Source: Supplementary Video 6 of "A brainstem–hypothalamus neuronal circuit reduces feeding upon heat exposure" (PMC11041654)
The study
The authors ask whether tanycytes, cells lining the wall of the brain's third ventricle with a process extending into the hypothalamus, respond to neuronal input, and whether they take part in the response of mice to brief heat.

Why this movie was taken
It is the last of three linked recordings (baseline, AMPA, then AMPA with NBQX). It shows a living coronal hypothalamic slice from an adult Rax-CreERT2::PC-G5-tdT mouse, in which tamoxifen makes tanycytes express the calcium sensor GCaMP5g (brighter when calcium rises). The slice is superfused with AMPA (100 µM), a glutamate receptor agonist, and NBQX (20 µM), an AMPA receptor antagonist. One panel, single-plane confocal, 20x objective, 488 nm excitation. Only GCaMP5g is described as captured; the blue-to-purple colours appear to be an intensity scale, with purple brighter (not stated). Frames are about 600 ms apart by the methods, so 300 frames would be about 3 min; playback is 50 fps. No clock, labels or scale bar, and drug timing within the movie is not given.

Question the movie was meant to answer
What does the tanycyte calcium signal do over time, and where, with both drugs present?

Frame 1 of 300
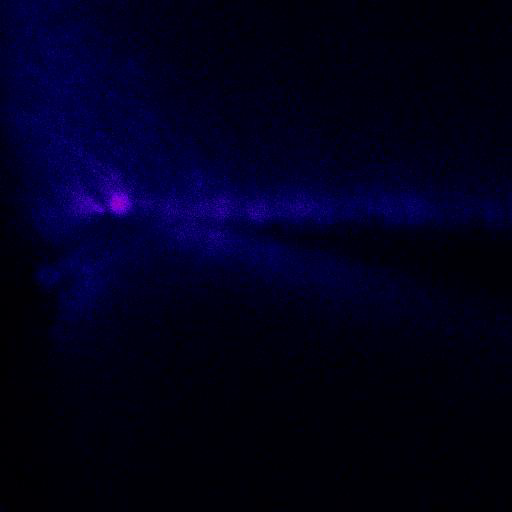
Tanycytes are radial-glia-like cells whose bodies line the third ventricle and whose single long process reaches into the hypothalamus, where it can meet neurons and blood vessels. This shape lets one cell touch cerebrospinal fluid at one end and neural tissue at the other. If glutamate opens AMPA receptors, cations enter and depolarise the cell; calcium may then rise through permeable receptors, voltage-gated channels or release from stores. Bath-applied AMPA also excites neurons, so tanycytes could respond directly or through transmitters those neurons release. NBQX competes with AMPA at its receptors on both cell types, so it tests whether a response needs these receptors, not which cell carries them.

At this moment most tanycytes show low GCaMP5g fluorescence. Their bodies form two bands, the facing walls of the ventricle, which converge on its narrow end and enclose a signal-free wedge of lumen; the companion recordings show the same field. One compact, soma-sized body in the wall near that end is clearly brightest, with a dimmer neighbour further toward the tissue edge, probably the ventral surface. The same spot was already brightest in the drug-free recording, so AMPA did not create the contrast. It may express more sensor, lie better in focus, or be a slicing-injured cell overloaded with calcium.

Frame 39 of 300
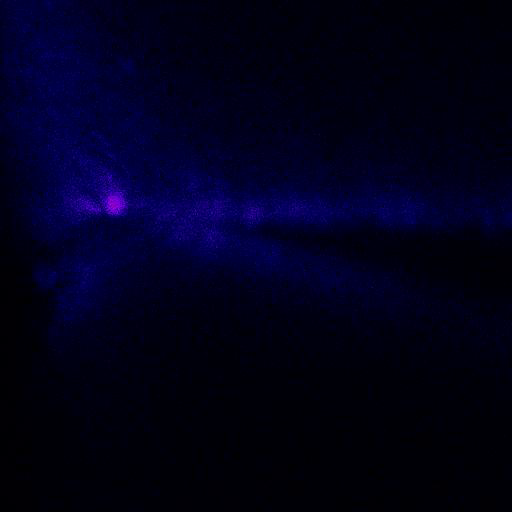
The tanycytes make no abrupt calcium response over these roughly 23 s: no cell flashes and no wave travels along the walls. GCaMP5g signal instead slips slowly, by about 5% in the brightest body and nearer 10% in its neighbour and along the same wall. The drug-free recording of this field faded at least as fast, so bleaching can explain this without a fall in calcium.

The absence of transients is informative because, in AMPA alone, single tanycytes in both walls of this field flared to up to about twice their brightness for 2 to 4 s. It fits NBQX keeping AMPA receptors closed: its affinity for them is about 0.05 to 0.15 µM in binding assays (PMC9916396), so 20 µM should compete effectively even against 100 µM AMPA. Receptor desensitisation would look similar. The bright body's slow fade gives no support for active signalling there, and leaves high sensor content or lasting calcium overload possible.

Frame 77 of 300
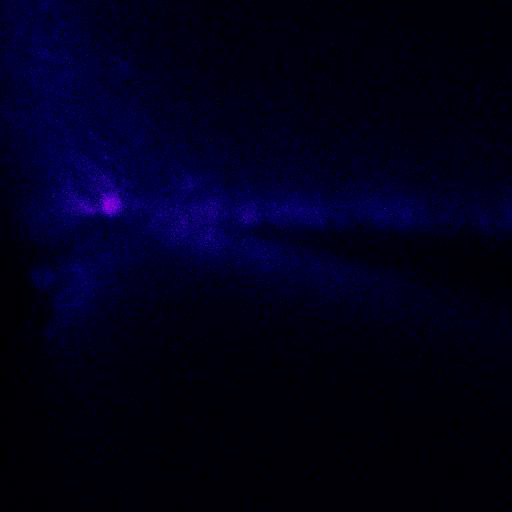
The tanycytes remain without transients for roughly another 23 s, while their GCaMP5g signal goes on fading. The brightest body is now about 10% below its starting level, and its neighbour and the same wall about 15% below. The drug-free recording lost about as much in the same time, so sensor bleaching is enough to explain it; the wall's slow slide toward the ventricle's narrow end may add a loss of focus. No rise starts in one cell or spreads to others.

About 46 s of quiet makes a strong response less likely, unless the drugs have yet to reach the cells. A brief, cell-sized rise of half the resting signal would have stood out here, but a rise of a fifth or less could be lost, partly because GCaMP5g's moderate affinity for calcium leaves it dim at typical resting levels. The quiet also gives no sign of tanycytes being driven indirectly by AMPA-excited neurons, as expected if NBQX blocks the neurons' receptors too.

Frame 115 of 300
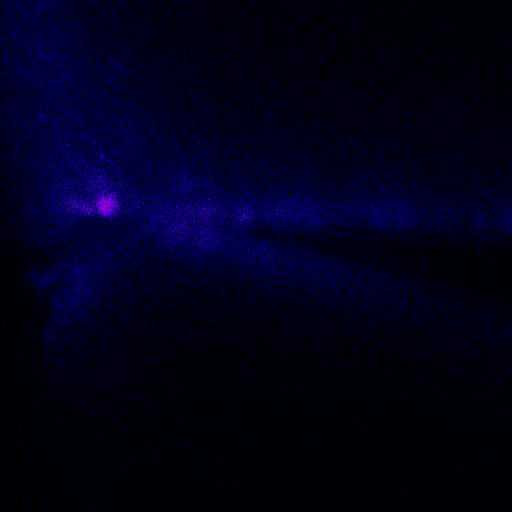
The tanycytes have now gone about 69 s without a transient, but their slow trends begin to differ. The brightest body, its neighbour and the wall they belong to stay below their starting GCaMP5g signal, while a patch of cells where the walls meet is about 10% brighter than at the start. This gain is too gradual to resemble the seconds-long flares seen here in AMPA alone, and it comes as the cells shift position, so movement into the focal plane is more likely than a calcium response.

In other work, tanycytes are coupled by connexin-43 gap junctions (PMC6275304), and ATP signalling helps carry calcium waves among them (PMC5681271), so a strong response in a few cells could spread along the wall. No such recruitment appears, which fits too little excitation to start it. NBQX leaves ATP receptors, gap junctions and calcium stores unblocked, so the quiet also suggests that these routes are not being strongly engaged, although this movie does not test whether the cells can still respond.

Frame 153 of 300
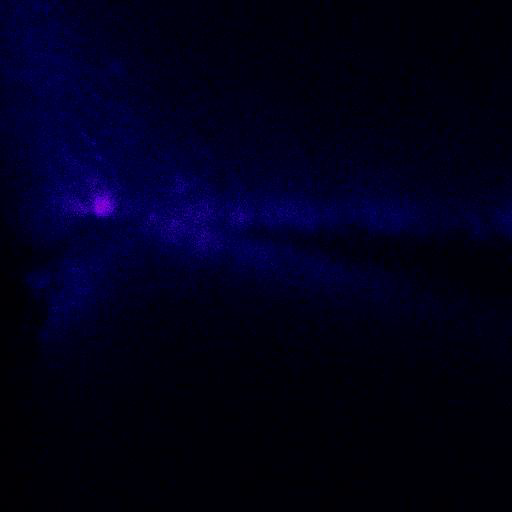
The tanycytes complete about 91 s without a calcium transient in either wall. Slow opposite trends continue: GCaMP5g signal falls in the brightest body's neighbour and along their wall, and rises in the cells where the walls meet, by now about 15% above the start. That wall has slid most of a cell's width toward the ventricle's narrow end, further than the opposite wall, so the two sides are moving relative to each other and to the focal plane. This can both hide and reveal cells without any change in calcium.

The junction group matters because it lines the narrow end of the ventricle, probably near the floor. A slow regional calcium rise there cannot be ruled out, but no single cell flares. The block should not be read as strictly AMPA-receptor specific: at high doses AMPA can also activate some kainate receptors, and NBQX inhibits those at micromolar levels (PMC9916396), so the lack of a response cannot separate the two receptor families.

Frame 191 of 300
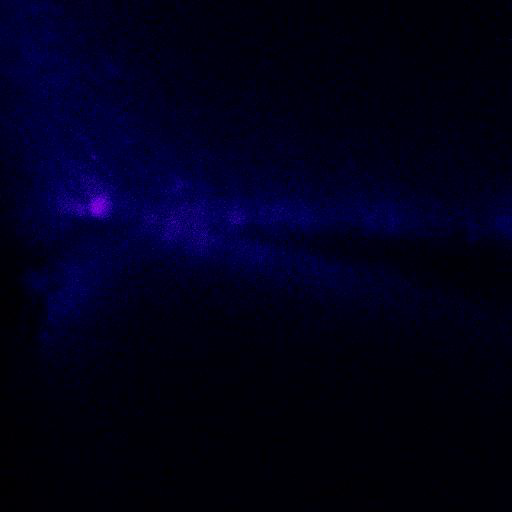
The tanycytes still show no transient at about 114 s, so there is no abrupt late response or escape from the block. The brightest body has lost about 15 to 20% of its starting GCaMP5g signal and its neighbour about a quarter, while the cells where the walls meet keep brightening slowly.

The brightest cell keeps its compact outline as it fades. A cell whose membrane was failing would probably swell or leak sensor and dim over minutes, so rapid lysis looks unlikely, though a stable, calcium-loaded injured cell remains possible. Its signal seems to fill the whole body with no dim nucleus. GCaMP is usually kept out of the nucleus in healthy cells, and its accumulation there goes with overexpression and damage in cultured neurons (PMC5904127), but the image is too coarse to decide.

A faint strand with a small punctum near this cell, perhaps a process, shows no travelling rise. The punctum has grown gradually brighter by nearly half since the start, without a pulse, which suits a structure drifting into focus. Calcium events confined to finer processes or endfeet outside this single plane would be missed.

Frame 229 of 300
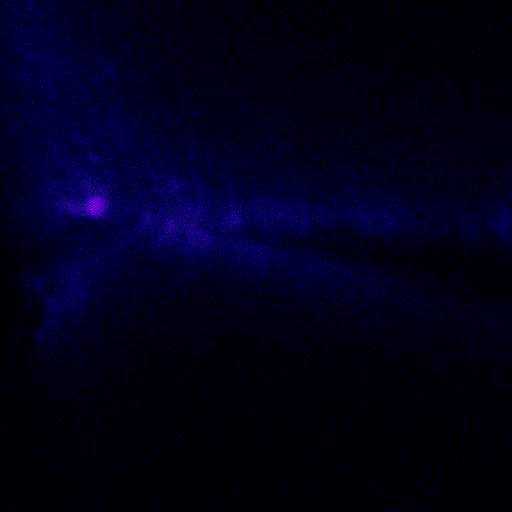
The tanycytes remain without transients to about 137 s. The brightest body and its wall keep fading, while the cells where the walls meet have gained about a fifth in GCaMP5g signal since the start. The bright patches in that group keep their places relative to one another as the tissue slides, so they are probably cells or parts of cells, with frame-to-frame flicker on top; none flares or passes a rise to the next.

NBQX leaves NMDA and metabotropic glutamate receptors free. AMPA itself barely activates these, but glutamate released by AMPA-excited neurons could, and metabotropic receptors can release calcium from stores in other glia. The continuing quiet gives no sign of strong signalling by that route, probably because NBQX also limits neuronal excitation.

Without a transient, there is no visible trigger for calcium-dependent secretion by the tanycytes, although secretion is not measured here. The lack of spontaneous events says less, because the drug-free recording of this field contained only a couple of clear brief ones in the walls.

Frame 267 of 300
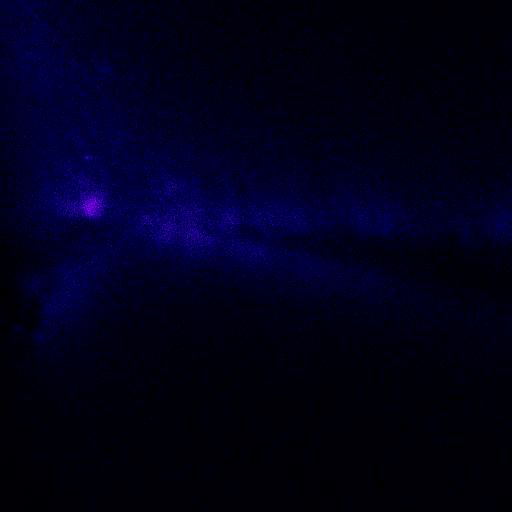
The tanycytes stay free of transients to about 160 s, in the brightest body, its neighbour, the junction group and both walls. The brightest body is now about a quarter dimmer than at the start, and its neighbour over 30% dimmer. The junction cells are over a fifth brighter, a slow trend still best matched to the walls shifting through the focal plane. The punctum on the faint strand holds steady over this interval, so it gives no evidence of a calcium event in a process.

Recording order offers an alternative to receptor block: this same field had already been recorded in AMPA, so desensitised receptors or partly emptied calcium stores could mute the cells. Against rapid muting, some transients still occurred more than two minutes into that recording, but the interval between recordings is not given. Sensor lost to bleaching, or a different set of cells in the plane, could also make responses harder to see. A recovered response after NBQX washout would help separate these, but this movie shows none.

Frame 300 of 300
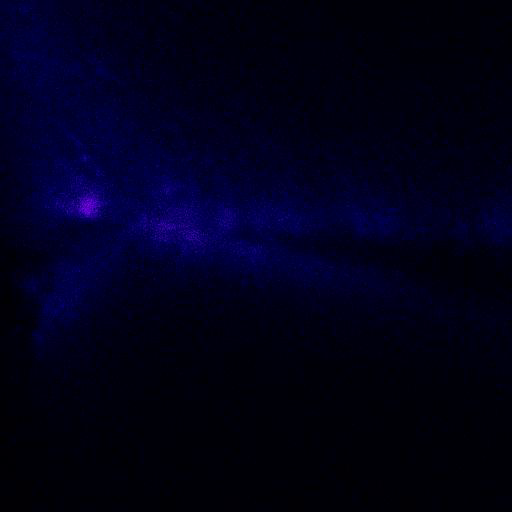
The tanycytes finish the recording, at about 180 s, without a single clear calcium transient. GCaMP5g signal in the brightest body ends about 30% below its starting level, and in its neighbour and along their wall about 35 to 40% below, while the cells where the walls meet end about 20 to 30% brighter and the adjoining part of the opposite wall also gains. The loss resembles the fading of the drug-free recording. The gain cannot be bleaching; movement into focus is the simplest cause, though a slow calcium rise is not excluded.

The faint strand is clearer in the last frame and runs through the punctum toward the brightest body, which supports its being a thin process. It appears along its visible length at once and only briefly, so a slight focus change or noise explains it better than a calcium wave. Whether it joins that body is unresolved.

Because this field flared repeatedly in AMPA alone, its silence here supports block by NBQX, but recovery after washout is needed to exclude desensitisation or rundown.

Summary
Tanycytes line the third ventricle and send a process into the hypothalamus. AMPA could excite them directly or through neurons, and channel entry or store release could then raise calcium and brighten GCaMP5g. NBQX competes for AMPA receptors on both cell types. Over about 180 s with both drugs (timing within the movie unknown), no tanycyte flares and no wave spreads along either wall of the ventricle. In AMPA alone, cells in both walls of this same field flared for about 2 to 4 s, some to about twice their brightness; the drug-free recording held only a couple of clear, smaller events.

Slow changes do occur. The brightest body loses about 30% of its signal, and its neighbour and wall about 35 to 40%. The cells where the walls meet gain about 20 to 30%, and the adjoining opposite wall also brightens. The drug-free recording faded by 25 to 35%, so bleaching can account for most of the loss. The gain is probably movement into focus, since the walls slide past each other. Resting calcium itself is not measured.

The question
With both drugs present, tanycyte GCaMP5g signal shows no transient or spreading rise over about 3 min. It stays brightest in one soma-sized body near the narrow end of the ventricle, declines slowly there and along the same wall, and rises slowly where the walls meet (frames 1, 77, 153, 229 and 300). Brief, cell-sized rises of half the local signal would have been seen in the brighter cells and walls; rises of a fifth or less, or outside the plane, could be missed. Set beside the AMPA recording, the silence supports block of an AMPA-receptor-dependent response. It does not show which cell carries the receptors, and without a washout it does not exclude desensitisation, bleaching or rundown. NBQX at this dose also inhibits some kainate receptors.

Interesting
1. The brightest body and its wall dim while the junction cells brighten (frames 1 to 300). In the drug-free recording both walls faded together, so bleaching alone cannot explain the split. Movement through the focal plane is likeliest; a slow regional calcium rise near the floor is possible. Confidence in the difference is high, in a calcium cause low. Test: volume imaging normalised to the calcium-insensitive tdTomato, with a vehicle-only time course.

2. One compact body outshines all other cells, and was already brightest before any drug. It may express more sensor, belong to a distinct tanycyte subtype, or be an injured cell overloaded with calcium. The brightness is certain, the cause unknown. Test: the tdTomato ratio, a viability dye, an ionomycin maximum, then subtype markers.

3. The ventricular lumen narrows by about a quarter to a third near its tip and hardly at all further out, as one wall slides nearly one and a half cell widths toward the narrow end. The field was almost still before drugs and moved further, by roughly two cell widths, in AMPA alone. AMPA could swell the slice by loading neurons with salt and water; a mechanical shift from changing the superfusate is simpler. Confidence in the movement is high, in swelling low. Test: image the wall in 3D with an extracellular dye, with and without each drug, and with a mock solution change.

